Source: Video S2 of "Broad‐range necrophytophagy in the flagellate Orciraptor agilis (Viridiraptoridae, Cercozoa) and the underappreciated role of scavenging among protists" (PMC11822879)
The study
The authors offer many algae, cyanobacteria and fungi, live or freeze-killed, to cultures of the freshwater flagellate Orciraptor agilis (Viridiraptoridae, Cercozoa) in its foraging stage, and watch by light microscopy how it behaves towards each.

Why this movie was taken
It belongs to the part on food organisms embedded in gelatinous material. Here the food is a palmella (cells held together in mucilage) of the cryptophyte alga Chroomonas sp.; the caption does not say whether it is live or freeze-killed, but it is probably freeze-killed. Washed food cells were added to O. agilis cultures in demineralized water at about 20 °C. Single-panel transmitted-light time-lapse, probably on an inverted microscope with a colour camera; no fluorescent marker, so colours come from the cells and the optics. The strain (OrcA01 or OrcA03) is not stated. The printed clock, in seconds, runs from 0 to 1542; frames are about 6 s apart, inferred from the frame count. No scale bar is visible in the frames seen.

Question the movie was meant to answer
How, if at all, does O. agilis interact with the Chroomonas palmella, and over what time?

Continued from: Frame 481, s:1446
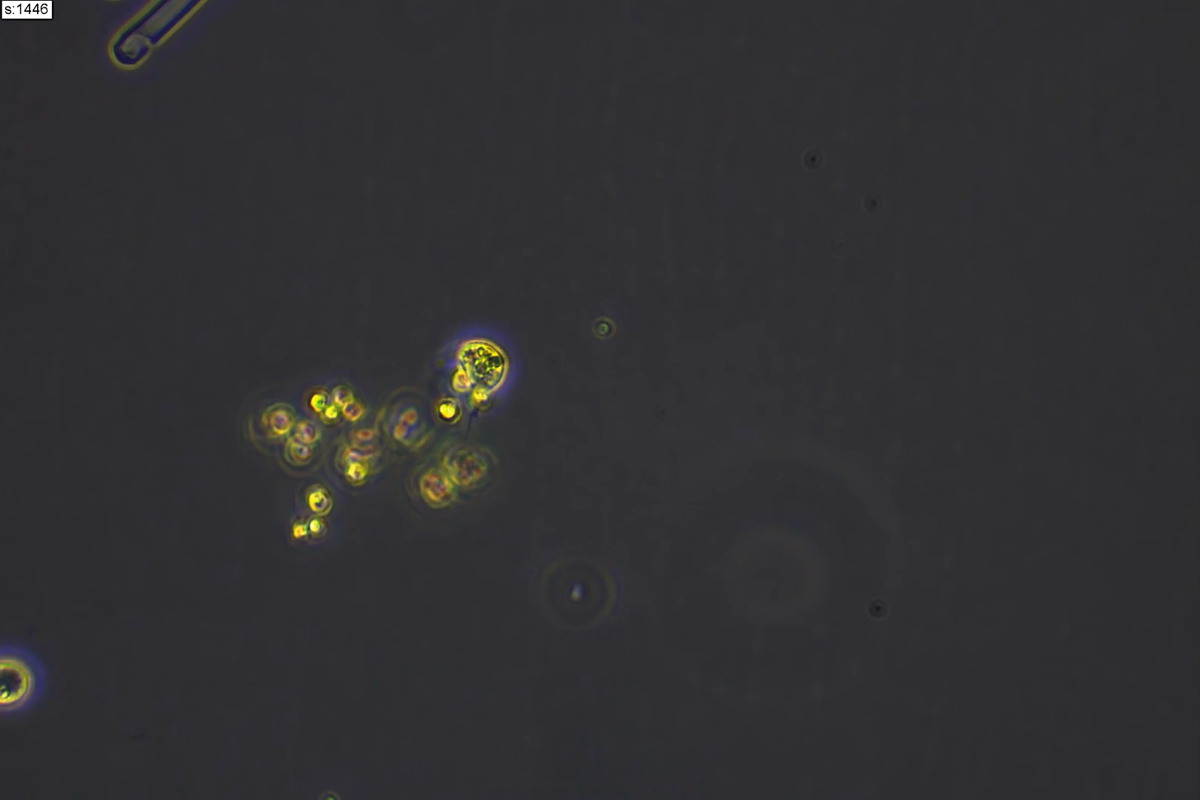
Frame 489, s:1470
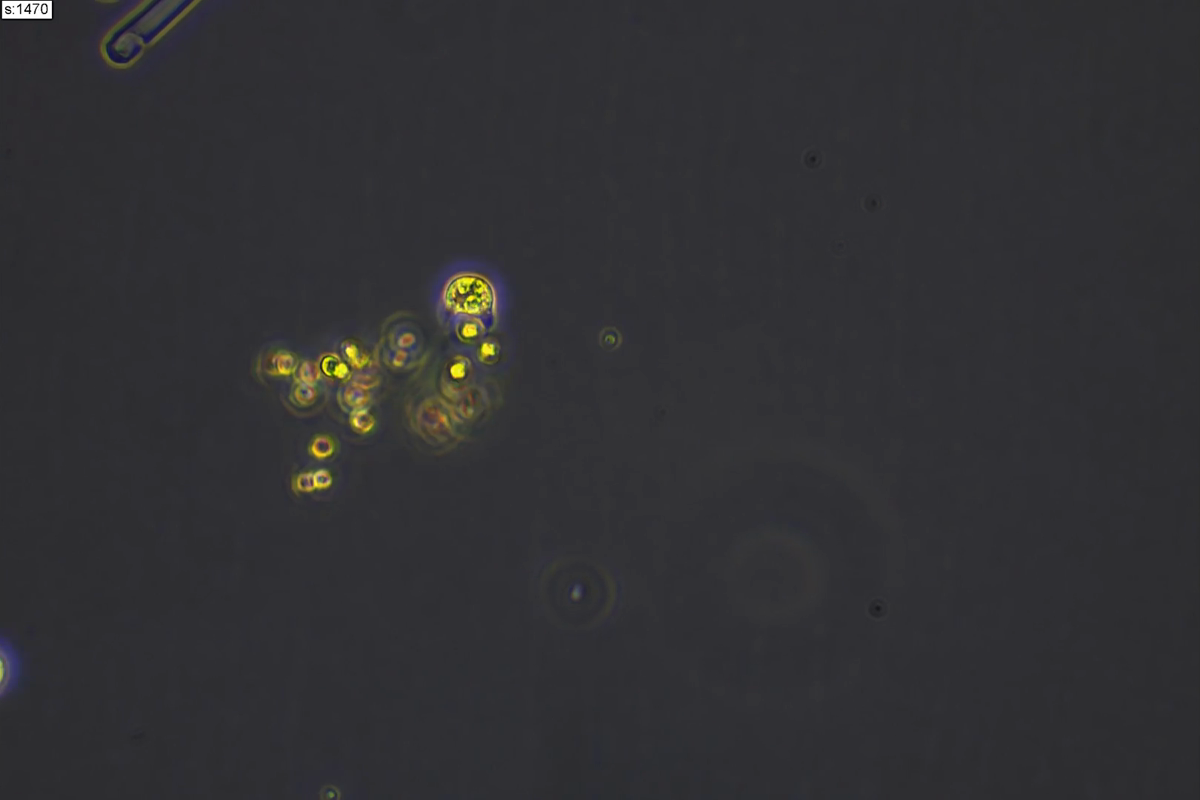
The flagellate slips off the two algae at its base while keeping a lateral hold, then starts to form a new feeding front around the nearer one. Between about 1449 and 1455 s its body draws back, leaving both algae clearly outside, so the cup I thought might still cover the nearer alga at 1446 s did not enclose it. Until about 1461 s the cell is a lopsided teardrop, with one tapered extension reaching toward the second alga. By 1467 to 1470 s it is a dome whose thin margins flank the nearer alga, as expected of cortical actin rebuilding a cup; no seal is visible.

The second and third algae keep their spacing, but the nearer alga ends slightly farther from both and closer to the retreating flagellate's path. It may be being tugged through stretching mucilage, although the colony is also tilting, as the refocusing outlying algae show. The forked thread is no longer distinct after 1449 s, so its identity stays open.

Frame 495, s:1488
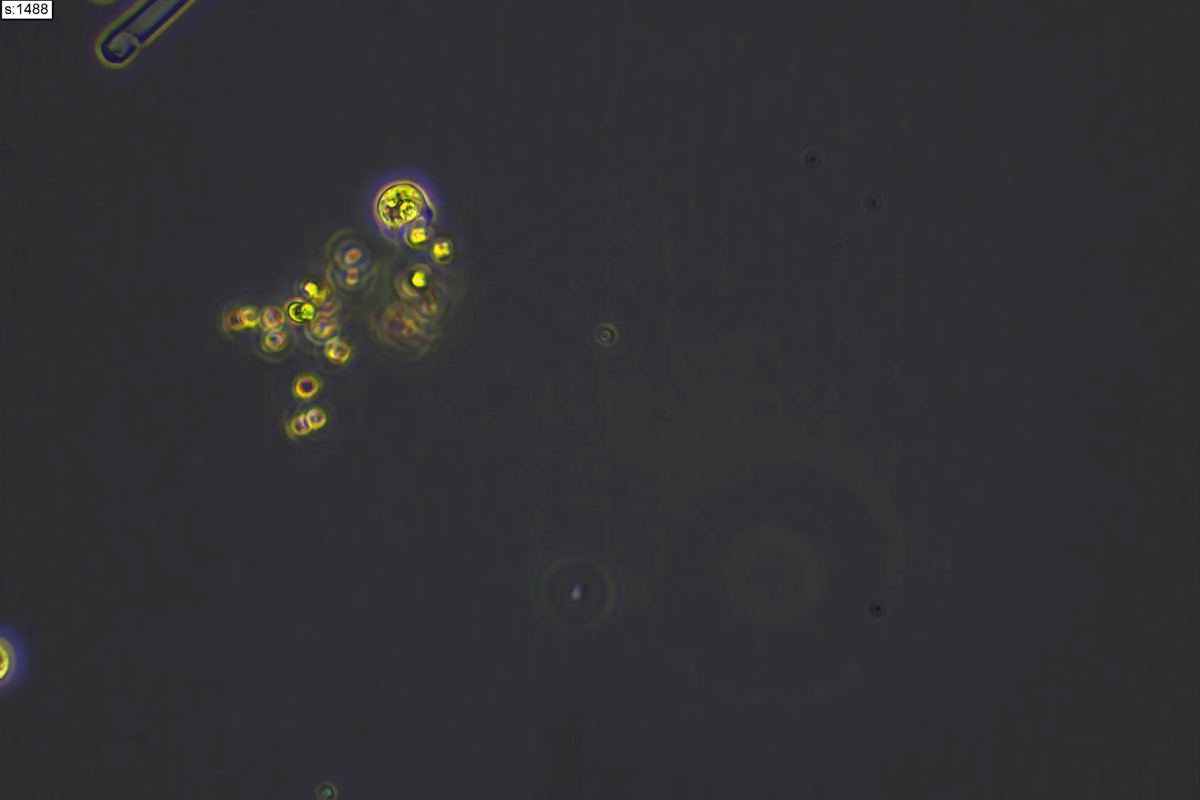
The flagellate again lets its feeding front shrink instead of closing it over the nearer alga. The dome with margins on both sides keeps an open base until about 1479 s, then gradually rounds up, leaving mainly one thin edge along the side of the nearer alga that faces the second. The alga stays outside, no closer to the flagellate's centre. Cortical actin is probably withdrawing most of the cup while a lateral attachment persists, although a roll of the cell could hide the other margin.

The three algae nearly keep their spacing, so the possible tug at 1470 s frees nothing. The colony instead turns as a whole, and the flagellate swings somewhat further about its hold, as a flexible gel link would allow. The predator now leads: it and the nearest algae travel about two flagellate diameters in these 18 s and the far end of the palmella about one, while the free particle and a rod-shaped object at the field's edge hardly move and the second large cell only jitters. Movement confined to the flagellate and what it holds favours towing, with the gel passing the pull to the far algae, over a general current.

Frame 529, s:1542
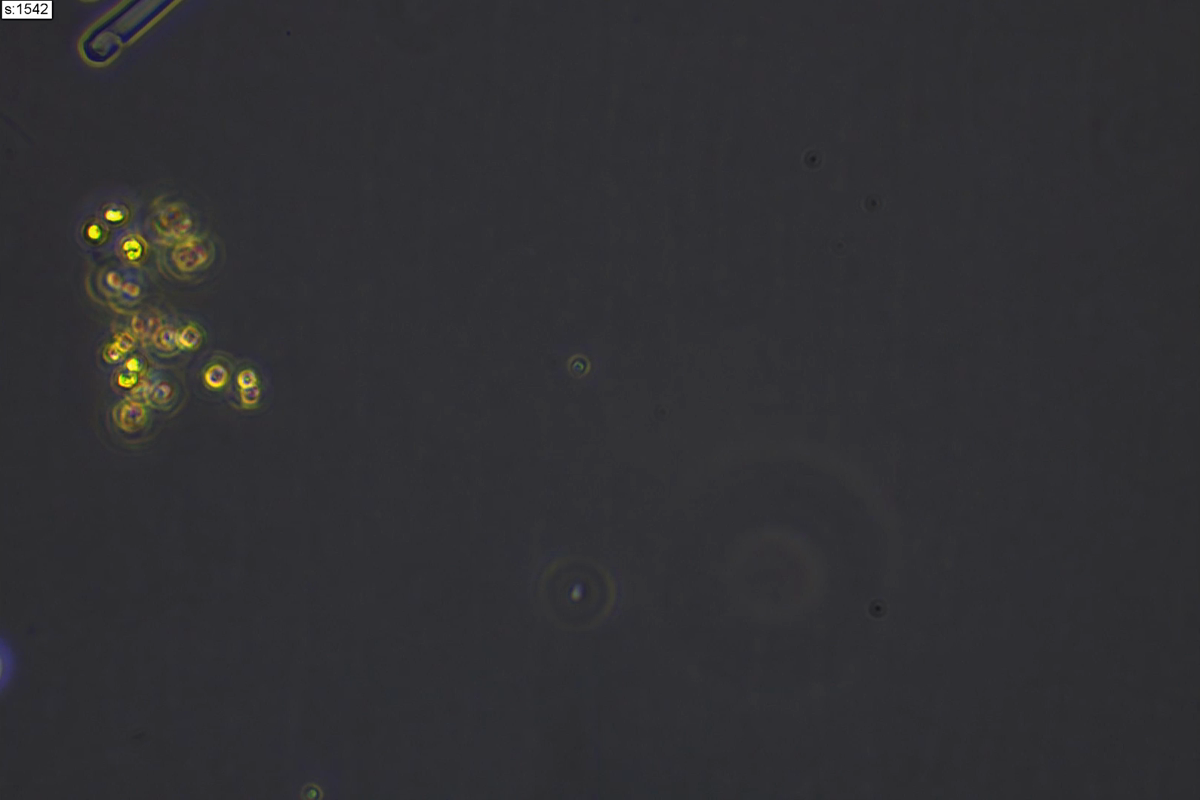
The flagellate ends its long handling of the palmella and leaves without the algae it last tried to enclose. It still flanks the nearer alga at 1506 s, but by 1518 s it is a smooth, round cell well clear of the colony. It moves off at about half a cell diameter every 3 s, turns sharply near 1530 s and has left the view by 1542 s, so it departs under its own power. A thin thread longer than the cell trails behind it, probably the posterior flagellum on which O. agilis glides. All three algae remain with nearly the same spacing, so the final attempts took none of them. Over about 25 minutes it has very probably eaten two algae, those enclosed by 228 s and drawn in by 1110 s. The gel's hold on the remaining prey, or satiation, could explain the departure.

At 1518 to 1524 s the trailing thread still spans the gap to the nearest alga. These near algae speed up as the flagellate pulls away and slow after the thread has come free at about 1527 s, while the far end of the colony and the free particle hardly move. The palmella is probably dragged by its near end through this thread. It keeps turning more slowly afterwards, so some water movement must also act. The gel itself remains cohesive, with no visible dispersal.

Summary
Orciraptor agilis feeds by holding a palmella and moulding its cell surface, probably with cortical actin, around single algae still embedded in mucilage. It is already attached at 0 s, with one alga at or within its tapered base. By 228 s that alga lies inside a smooth outline, and by about 312 s it has moved to the cell's middle, as expected of a sealed food vacuole. Broad fronts then form and withdraw (about 411 to 543 s), and the cell rounds up on a narrow hold (600 s). A lobe covers another alga by 645 s but is fully withdrawn by 864 s. After a long pause, the same alga is pulled across the flagellate's margin between 1077 and 1110 s, beside a pseudopodium-like process, and then carried deeper inside until about 1280 s: very probably a second uptake. Further fronts between about 1150 and 1506 s capture nothing. By 1518 s the flagellate is clear of the colony, trailing what is probably its posterior flagellum. The gel stays cohesive throughout and probably resists removal of prey. A current probably causes much of the early drift, but from about 1470 s the flagellate probably tows the colony.

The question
The movie answers much of it. It clearly shows close, repeated interaction lasting from before 0 s until about 1512 s, so at least 25 minutes. The flagellate holds the palmella, extends fronts and thin processes around individual algae, and often gives up (fronts at 498, 645, 1308 and 1470 s). Two algae are very probably extracted and swallowed whole: one enclosed by 228 s and one drawn in by 1110 s, each followed inside the cell afterwards. The algae outside near the feeding site fall from four at 228 s to three at 1542 s. Neither the sealing of a cup nor digestion is resolved, and whether the gel is cut, dissolved or merely stretched remains open.

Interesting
1. The flagellate fails with an alga by spreading over it (645 to 864 s), yet later takes the same alga within about 33 s by pulling it in. Minutes of handling may loosen the gel, perhaps enzymatically, or a pseudopodium may simply gain a better grip. The change of method is clear, the cause is a guess. Offer free and embedded cells, with labelled actin and stained mucilage.

2. The flagellate keeps a narrow hold for minutes between attempts (about 576 to 621 s, again 732 to 1077 s). This could be an adhesive foot from which new fronts grow, or just trapped mucilage. I am moderately sure of the attachment, not of its nature. Ink or lectin staining of mucilage, actin staining and electron microscopy would distinguish them.

3. A second large, pigmented flagellate drifts close to the colony, then between about 882 and 918 s shows thread-like flagella, turns and swims off without attaching. It may be a fed O. agilis in a digesting, non-foraging state. I am fairly sure it is a live flagellate, less sure of its species and state. Following single cells after meals, then offering fresh palmellae, would test this.

